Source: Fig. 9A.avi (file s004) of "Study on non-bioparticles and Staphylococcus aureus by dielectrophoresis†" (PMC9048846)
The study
The authors build a glass chip with thin aluminium electrodes in a radial-interdigital pattern, so the gaps between strips change in width. They apply alternating voltage at different frequencies and watch how beads and bacteria respond to the non-uniform field (dielectrophoresis).

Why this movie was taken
It shows live S. aureus alone; a companion movie shows heat-killed cells. Cells (about 1 µm, about 4.4 × 10^7 per mL) were stained with methylthionine chloride (methylene blue), a dye and not a fluorescent reporter, and suspended in dilute buffer. Single view from an upright light microscope. The dark strips are presumably the opaque electrodes (designed 60 µm wide) and the bright bands the gaps; "AC" is printed across one gap. The signal is 8 V peak-to-peak, 10 kHz to 40 MHz; a printed label gives the frequency. The paper states recording at 10 frames per second; playback speed and time per frequency are not given. No scale bar is visible in the frames seen.

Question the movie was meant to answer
Where are live S. aureus cells at each field frequency, and does their position or arrangement change when the frequency changes?

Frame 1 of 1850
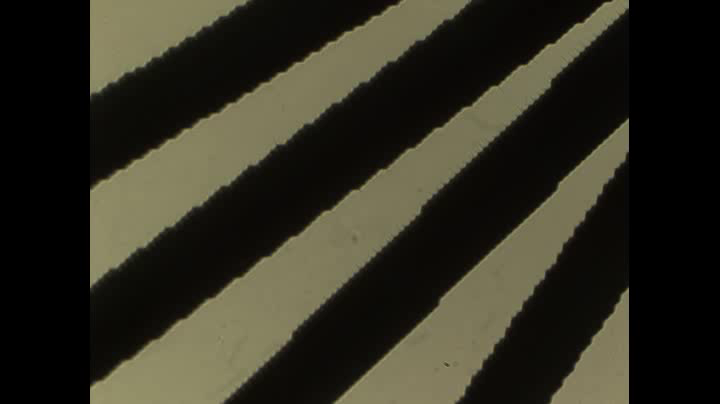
The system is a suspension of live *Staphylococcus aureus*, non-motile cocci about 1 µm across, lying over aluminium electrodes whose gaps narrow along their length. Each cell has a thick, charged peptidoglycan and teichoic acid wall around an insulating membrane, which encloses an ion-rich cytoplasm. An alternating field polarises these layers. In cells generally, an intact membrane shields the cytoplasm at low frequency, where in bacteria wall ions and surface charge matter most; at higher frequency the field reaches the conductive interior. Cells more polarisable than the buffer are drawn to strong field at electrode edges and narrow gaps (positive dielectrophoresis), while less polarisable cells are pushed away. The frequency series therefore probes the electrical structure of living cells, and because the cocci cannot swim, any directed movement must come from the field or from fluid flow.

The cells may already be responding: faint stubs stand along one toothed edge of the middle gap, most clearly toward its narrow end, and no chain clearly crosses the gap. No "AC" or frequency label is printed yet, but the stubs suggest that the field has just been switched on. Single cocci would be only about as wide as one image point, so sparse specks do not mean few cells. Some larger specks and smudges may be dirt, and the opaque strips would hide any cells beneath them.

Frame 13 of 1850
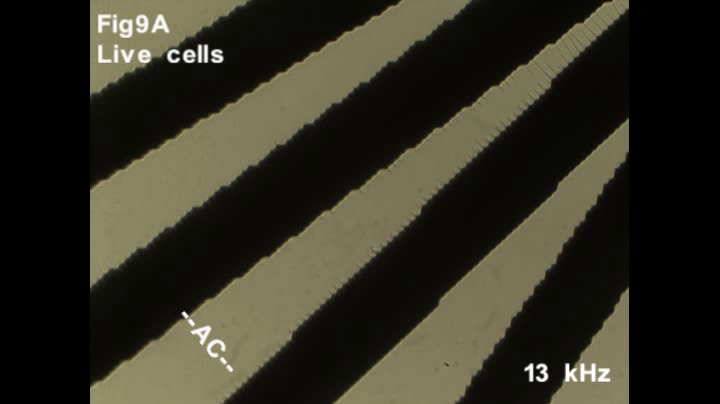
The live cocci are now polarising and joining into chains along the field. Fine threads cross the narrowest part of the energised gap, and short bristles project mainly from the finely toothed electrode edge where the gap is wider. The threads appear first at the narrow end, where the same voltage gives the strongest field, then spread toward the wider part. Neighbouring gaps stay essentially unchanged, which ties the response to the applied field.

Each coccus probably becomes an induced dipole and attracts others end to end, as in pearl chains of other cells. Chaining alone does not reveal the sign of dielectrophoresis, but attachment to strong-field edges favours positive dielectrophoresis at 13 kHz. The small teeth probably concentrate the field and give chains preferred places to root. Mobile ions in the wall and around its charged surface could make the cells more polarisable than the dilute buffer, while field-driven flow may help deliver them.

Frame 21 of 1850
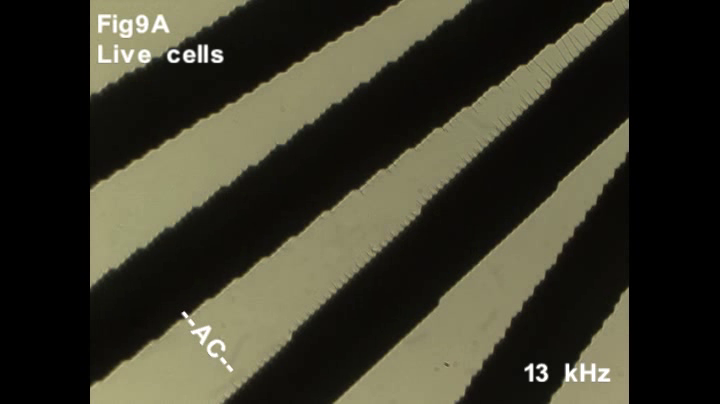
The live cocci stay held in chains at 13 kHz, and the chains grow only slightly. Bristles along the favoured electrode edge look a little longer and more distinct, especially just beyond the bridged narrow end, while the wide end keeps only short stubs. The whole field also brightens, so part of this gain may be contrast rather than newly captured cells.

Growth next to the bridged zone fits chain tips acting as field concentrators: a polarised coccus strengthens the field at its free end, so the next cell probably docks there. A wider gap has a weaker field and needs more cells per bridge, so its chains remain incomplete.

A few short projections also stand on the opposite edge. An alternating field should attract cells to both edges, so the imbalance probably reflects edge shape: the favoured edge carries regular small teeth about 6 µm apart, while the other has longer, coarser steps, and teeth concentrate the field. In the companion movie, heat-killed cells first gather on the same edge, which fits a property of the chip better than of the cells. Uneven flow or one-sided lighting could add to it. The unenergised gaps still form no chains.

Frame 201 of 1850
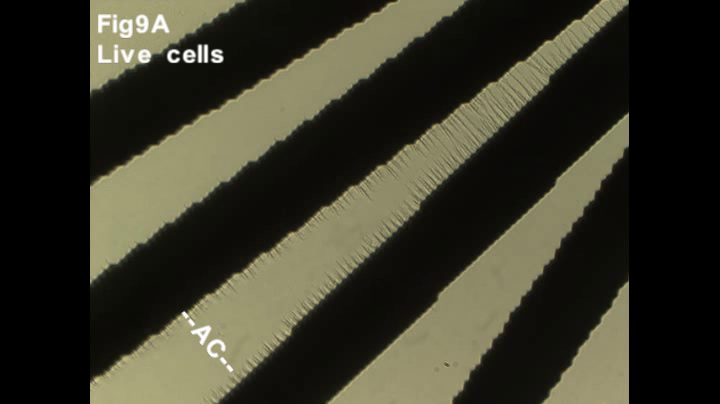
The live cocci keep joining into chains, and the bridged zone advances from the narrow end into much wider gap, by roughly 75 µm between frames 77 and 201 if the electrodes are 60 µm wide. The label changed to 70 kHz early in the interval and then faded, so the present frequency is probably 70 kHz. Growth is gradual and no chains visibly break up, so the cells remain attracted to strong field and to each other, favouring positive dielectrophoresis.

Bristles now line both edges even at the wide end, so the coarser edge captures cells too but starts later. Chains rooted on opposite edges probably meet to complete bridges.

Higher frequency could help: ions have less time to screen the electrodes, so more voltage reaches the cells, and the field may begin to penetrate their membranes. However, growth shows no clear change of pace when the label switches, so continued capture over time explains it at least as well. A few fine spikes on the outer edge of one energised electrode may reflect stray field, while the other gaps form no bridges.

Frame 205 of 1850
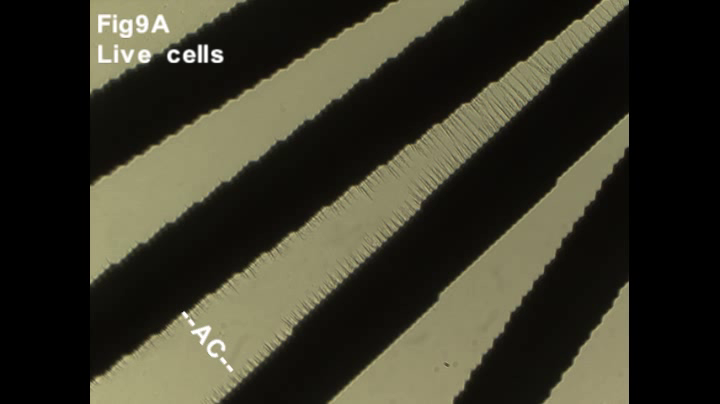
The live cocci hold the same arrangement over these four frames: complete bridges at the narrow end, and bristles on both edges of the wider gap whose tips still do not meet. No chain visibly extends, detaches or breaks. At the stated recording rate this would be roughly 0.4 s, though playback speed is unknown, so the pause shows only that chain growth is slow on this scale, not that capture has finished.

Chains that keep their shape suggest that field-induced attraction still outweighs Brownian motion and drag. Adhesion between cells or to the electrode could also hold them, and only a drop or change in the field would separate these possibilities. Further growth probably waits for new cocci to reach the chain tips. The neighbouring gap remains free of chains. No frequency label is printed, so 70 kHz is still only the likely setting.

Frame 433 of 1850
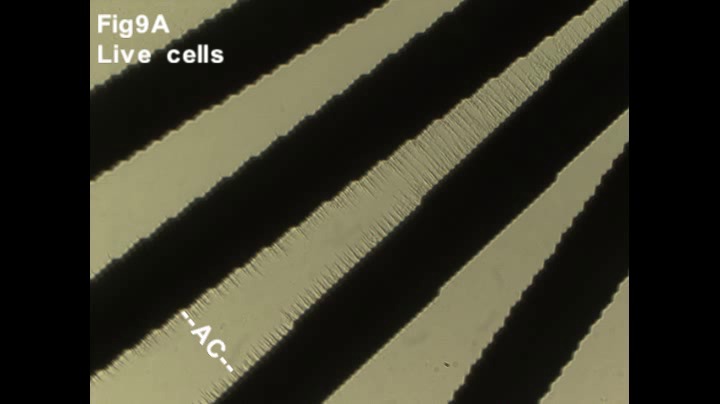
The live cocci keep adding to their chains, but slowly. Complete bridges advance only about 10 µm during this interval and now reach roughly to a step in one electrode edge, where the gap abruptly widens. Beyond it, bristles on both edges are slightly longer. Chain tips still do not meet at the wide end, and no broad release occurs, so the cells' attraction to strong field and to one another probably persists. No new frequency label has been printed since 70 kHz, so that is probably still the setting.

The slow advance fits growth limited by the delivery of new cocci, since nearby suspension has probably been partly depleted and wider gaps need longer chains under a weaker field. The step itself may also hold the front back.

Near the narrow end, the once-straight bridges look more irregular and grainy. Crowded chains may be touching sideways or buckling, or local flow may be disturbing them; a slight focus change could also blur them. This is not clear evidence that the cells have lost polarisability. The neighbouring gap still forms no chains.

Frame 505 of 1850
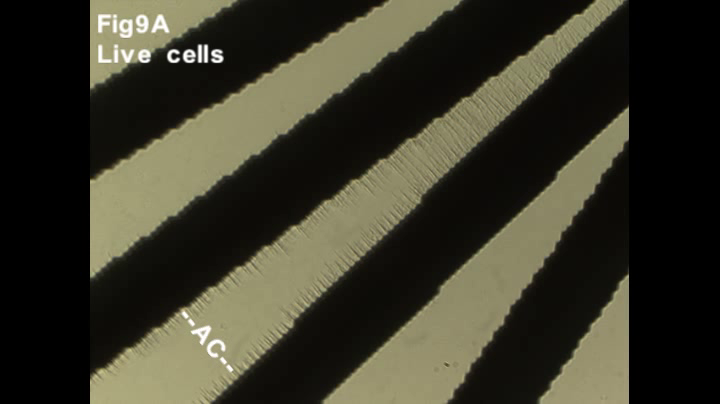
The live cocci have nearly stopped rearranging. Bridges still fill the narrow part of the energised gap and end at the step where it widens, and bristles on both edges of the wider part keep about the same length, with a clear space between their tips. No chain visibly releases, and the bridged zone does not clearly advance. Capture has therefore slowed to a near-plateau, probably because few free cocci remain within reach and the field across the wider gap is too weak to draw in distant ones quickly.

The crowded bridges near the narrow end keep about the same grainy, slightly irregular texture, which argues against rapid breakdown of the chains there. Small sideways shifts between touching chains, or focus, could explain it.

The steady pattern suggests the cells remain polarised, though adhesion could also help hold them. No new frequency label has appeared since 70 kHz, so the plateau probably belongs to that setting. The neighbouring gaps still form no chains.

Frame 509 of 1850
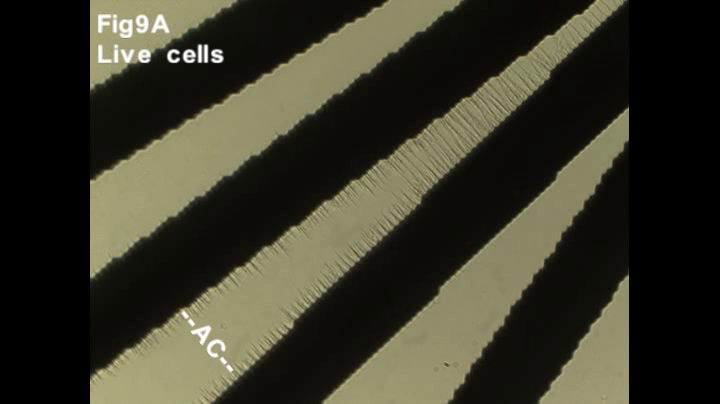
The live cocci probably keep the arrangement they had, although their bridges suddenly look different. In the narrow and middle parts of the energised gap, the threads become darker and more clearly parallel, but they stand in the same places and about the same distance apart as before. The bristles beyond them keep about the same length, with unjoined tips, so neither capture nor bundling explains the change.

The chip also shifts back very slightly against its slow drift, so a cut in the recording or a refocus is the likeliest cause. If some time was skipped, touching chains could also have straightened along the field. No frequency label is printed, so nothing ties this to a switch.

The change therefore says little about polarisability. It does show that much of the grainy look of the bridges depends on how they are imaged, while the straight chains beneath it persist. The neighbouring gaps still form no chains.

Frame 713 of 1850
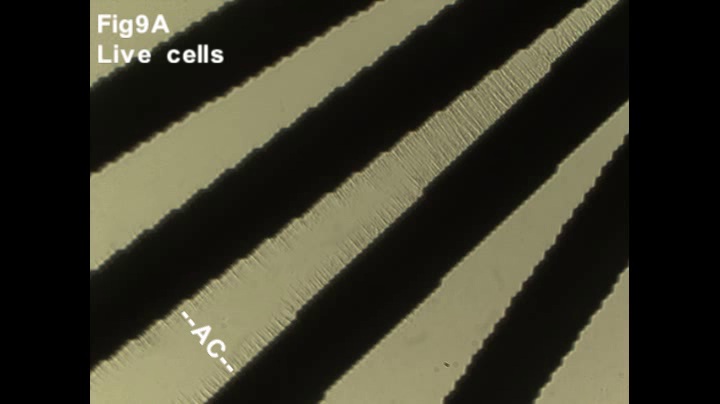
The live cocci stay trapped in the same overall arrangement: bridges fill the narrow part of the energised gap, and bristles line both edges of the wider part without meeting. Their reach hardly changes, so capture remains near its plateau. The cells probably still polarise strongly enough to hold position, though adhesion could help.

The bridges gradually lose their dark, separate strands and become a paler, finer, grainier mesh, without visible release of cells into the gap. Chains may be loosening sideways or shifting in height as their dipole attractions change. However, the bristles pale too, the electrode edges soften and the whole chip drifts, so a slow focus change is more likely. No new frequency label appears, and the neighbouring gaps still form no chains.

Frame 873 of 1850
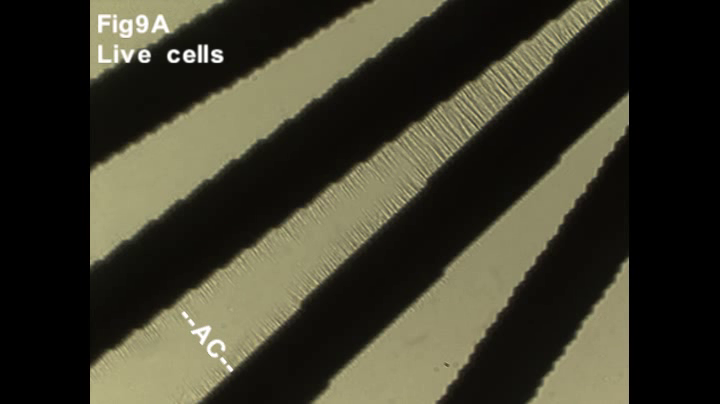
The live cocci remain held in the same places. Complete bridges still end where the energised gap steps wider, and the front of the bridged zone does not clearly advance. Beyond it, bristles from the two edges look somewhat longer and denser, narrowing the open channel from about a third to about a quarter of the gap. Slow capture may therefore continue at the bristle tips, limited by few free cells within reach and the weaker field across the wider gap, although the changed focus would also widen faint tips.

Within the bridges, the fine mesh returns early in the interval to darker, more separate strands, some leaning or converging, and this texture then persists. The strands look strongest when the electrode edges look softest, so changing focus probably produces much of this. Neighbouring chains may also draw together sideways, but the reversal of texture without large capture or release makes it a poor measure of polarisability.

No new frequency label appears, and the neighbouring gaps still form no chains.

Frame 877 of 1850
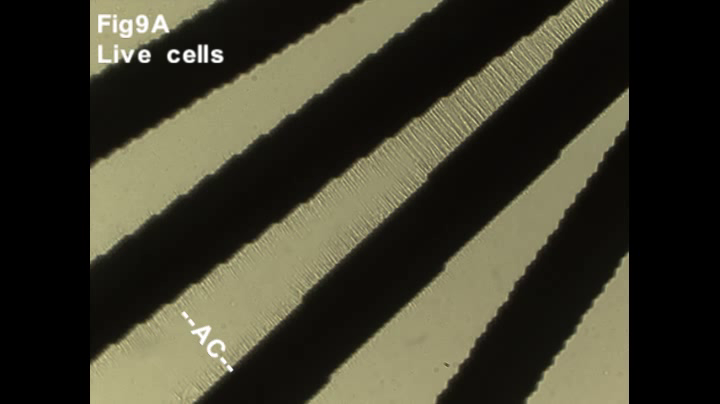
The live cocci keep the same chains across what is probably a cut in the recording. The whole chip jumps by several cell widths between these frames, its earlier steady drift stops, and focus and brightness change at once. Bridges and bristles move with the electrode edges, and no chain visibly detaches or breaks. Where the energised gap widens, bristle tips still leave an open channel. Field attraction probably holds the cells, though adhesion could contribute, and because the time skipped is unknown, the match says only that the arrangement is long-lived.

Within the bridges, strands that leaned together now look finer, straighter and more parallel. Chains may have realigned along the field during unrecorded time, but the focus change could produce the same look. The short projections on the outer electrode edge persist without growing into bridges, consistent with a weak stray field there.

The larger speck and smudge in the neighbouring gap stay put while the chip moves, so they are probably dirt in the optics, not cells.

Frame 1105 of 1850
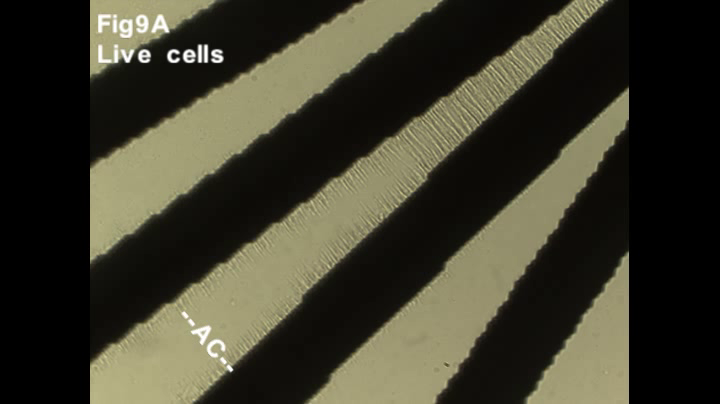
The live cocci remain chained in the same places, but their hold in the wide gap may ease slightly at the end. Bridges still fill the narrow part of the energised gap, unchanged in contrast and straightness. Just beyond them, the channel between opposing bristle tips stays steady for most of the interval and then looks a little clearer, while some bristles look sparser and coarser. The change is small, with no burst of released cells.

If real, it could mean that chains are merging sideways into fewer, thicker strands, or that a few weakly held tip cells are leaving. Tips in the wide gap should respond first to weaker polarisation, because the field there is lowest, whereas completed bridges sit in stronger field and are anchored at both ends. The electrode edges and bridges keep the same sharpness, so focus is an unlikely cause.

Most cells clearly remain captured, so this is not a switch to repulsion. No new frequency label appears, so the change cannot be tied to a setting, and the neighbouring gaps still form no bridges.

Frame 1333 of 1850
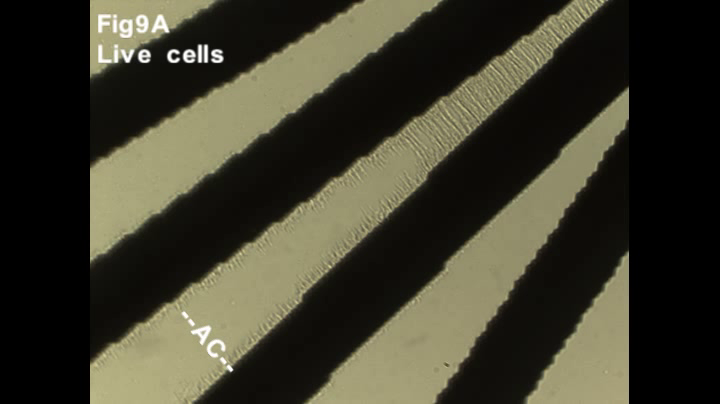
The live cocci are partly losing their field-driven hold where the field is weakest. A 10 MHz label appears early and then fades, so 10 MHz is probably still the setting. Just as it fades, the bristle tips in the wide gap pull back noticeably within one image update, and the bristles then become shorter, sparser and more uneven, some leaning over. The open channel widens from about 30% to about 40% of the gap. The outer-edge spikes shrink slightly too. Bridges in the narrow part persist, so this is weakening rather than general repulsion.

At this frequency, the field largely bypasses the membrane and probes the cytoplasm. Cytoplasmic ions can keep live cells more polarisable than dilute buffer, but their advantage falls as the field reverses too quickly for charge to build up. Weaker dipoles would let Brownian motion and flow remove or tilt tip cells first, whereas bridges have stronger field and two anchors. Reduced voltage delivery at 10 MHz could look similar.

The companion movie of heat-killed cells argues for a role of the living cytoplasm: at its 10 MHz label most chains collapse and many specks, probably freed cells, later fill a neighbouring gap. Here no such specks appear, so most live cells probably stayed attached near the edges.

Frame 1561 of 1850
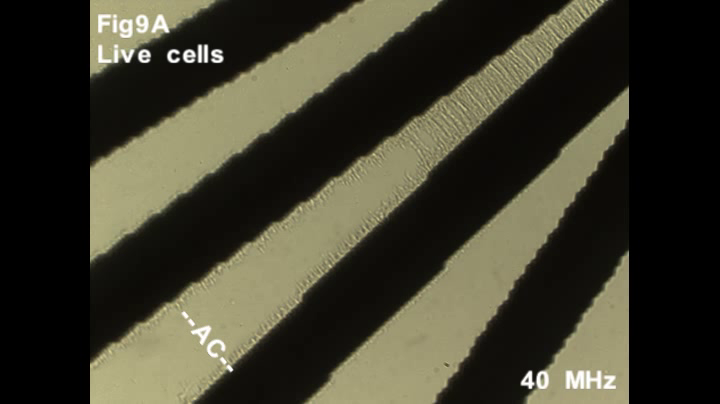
The live cocci keep loosening where the field is weakest, yet most stay captured even after the 40 MHz label appears late in the interval. Bridges still fill the narrow part of the energised gap, but those at its widening front look frayed and tilted. Beyond them, bristles become more matted and uneven, many leaning toward their electrode edges. Most of this loosening is slow and precedes the label, so it probably belongs to 10 MHz. The front starts to fray faster shortly before 40 MHz is printed, which could mean that the label lags the switch; no sudden release or repulsion follows.

At tens of megahertz, cytoplasmic ions have little time to move within each field cycle, so a cell's advantage over the buffer increasingly depends on permittivity, which favours water. The cocci are probably left with weaker dipoles, letting flow and Brownian motion bend chains. Persistent bridges suggest weak attraction remains, but adhesion could hold them, and voltage losses at 40 MHz could mimic weaker polarisation. The neighbouring gaps gain no bridges, so any lost cells do not visibly re-collect there.

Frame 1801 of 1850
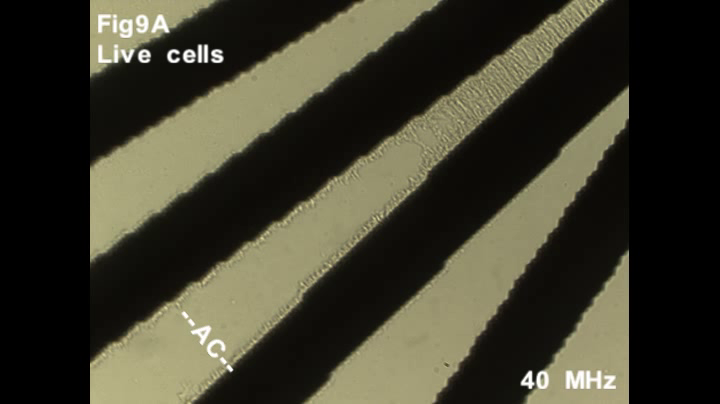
The live cocci are losing the alignment that the field imposed on them, and 40 MHz stays on the label throughout. Bristles along both edges shrink gradually into low, matted rims, so the wide channel clears. At the front of the bridged zone, straight threads kink into a tangled mesh with small openings, while the narrowest part keeps more of its parallel order.

Dipole attraction between cells scales with the square of their polarisation contrast with the buffer, whichever its sign. Loss of straight chains therefore suggests that this contrast is near zero, probably close to a crossover, although voltage loss at 40 MHz would look similar. The cocci do not gather in the open channel, so repulsion is not evident, though cells moving over the opaque electrodes would be hidden.

Correction: the persistence of bridges, which I read as weak attraction, may owe more to adhesion, since the cells stay clumped after alignment fades. Stronger field probably preserves order at the narrow end.

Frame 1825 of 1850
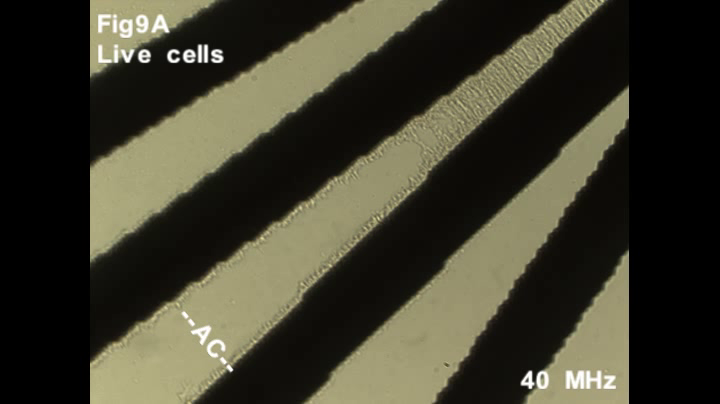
The live cocci hold the arrangement they had reached at 40 MHz. Low, matted rims still line both edges of the wide channel, the tangled mesh with its small openings still closes the front of the bridged zone, and the narrowest part keeps its more parallel threads. No clump visibly detaches, no chain straightens, and no cells gather in the open channel or form bridges in the neighbouring gaps.

The loss of alignment has therefore slowed or paused, with neither recapture nor clear repulsion. This fits cells with little polarisation contrast left, held in clumps by adhesion, entanglement or weak residual attraction.

The interval is a weak test of which one acts. In this part of the movie the picture changes only about once every 24 frames, so the two frames are consecutive images, and the real time between them is unknown. At the stated recording rate it would be about 2.4 s, in which a free 1 µm coccus would diffuse only about one or two cell diameters. Switching the field off would be more decisive.

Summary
Each live *S. aureus* coccus is an ion-rich cytoplasm inside an insulating membrane and a charged wall. An alternating field probably makes it an induced dipole, which attracts neighbours end to end and is drawn to strong field if the cell is more polarisable than the buffer. Faint stubs already lined one toothed edge of the energised gap at frame 1. By frame 13, at 13 kHz, threads crossed its narrowest part, where the field is strongest. By frame 201, probably at 70 kHz, bridges filled much wider gap and bristles lined both edges. Growth then slowed to a near-plateau (frames 433–1105), with bridges ending where the gap steps wider, probably limited by cell supply and weak field. Sudden texture changes near frames 509 and 877 are probably cuts or focus changes, not rearrangements. Bristle tips eased slightly by frame 1105, then pulled back clearly around frame 1177, just after a 10 MHz label (frames 1137–1169). At 40 MHz (labelled from frame 1509), bristles collapsed into matted rims and the bridge front became a tangled mesh by frame 1801. Frame 1825 was nearly unchanged. After frame 877 the picture updates only about every 24 frames, so frame numbers are not reliable seconds.

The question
The movie answers this partly. At 13 kHz and probably 70 kHz (through frame 1105, with no other label printed), live cells form straight chains on the electrode edges and across the narrow gap, favouring positive dielectrophoresis. At 10 MHz they stay in the same places, but wide-gap chains shorten: the open channel grows from about 30% to 40% of the gap by frame 1333. At 40 MHz most visible cells remain at the edges and in the narrow gap, but their alignment fails, most at the bridge front and least in the narrowest part; clear repulsion is not seen. Arrangement therefore changes more than location. In the companion movie, heat-killed cells lose most chains at the 10 MHz label and specks, probably freed cells, later appear in a neighbouring gap; live cells show no such spread. Some loosening preceded each high-frequency label. Exposure time, voltage loss, cuts and cells hidden over the electrodes limit any frequency-by-frequency answer.

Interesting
First, cocci stay clumped after their chains lose alignment (frames 1801–1825). Wall or surface adhesion may outlast dipole attraction. I am moderately sure of the clumping and unsure of its cause. Switching the field off, adding a mild surfactant, and comparing with inert beads would separate adhesion from residual attraction.

Second, live chains weaken first in wide gaps, at 10 MHz, while heat-killed chains there largely fall apart. Live cells may be approaching an upper crossover set by cytoplasmic conductivity, which heat-killed cells with leaky membranes would reach sooner. In a human glioblastoma line such crossovers lay near 67–109 MHz [PMC8534203]. I am fairly sure of the pattern but not of the cause. Measuring voltage at the chip, randomising the frequency order, varying buffer conductivity, and permeabilising cells with nisin would test this.

Third, capture begins on an edge with regular teeth about 6 µm apart (if electrodes are 60 µm wide), and short spikes on the outer electrode edges never grew into bridges. Edge shape and stray field may decide where cells root. I am moderately sure. Field modelling, smooth-edged electrodes and changing how neighbouring strips are grounded would test it.

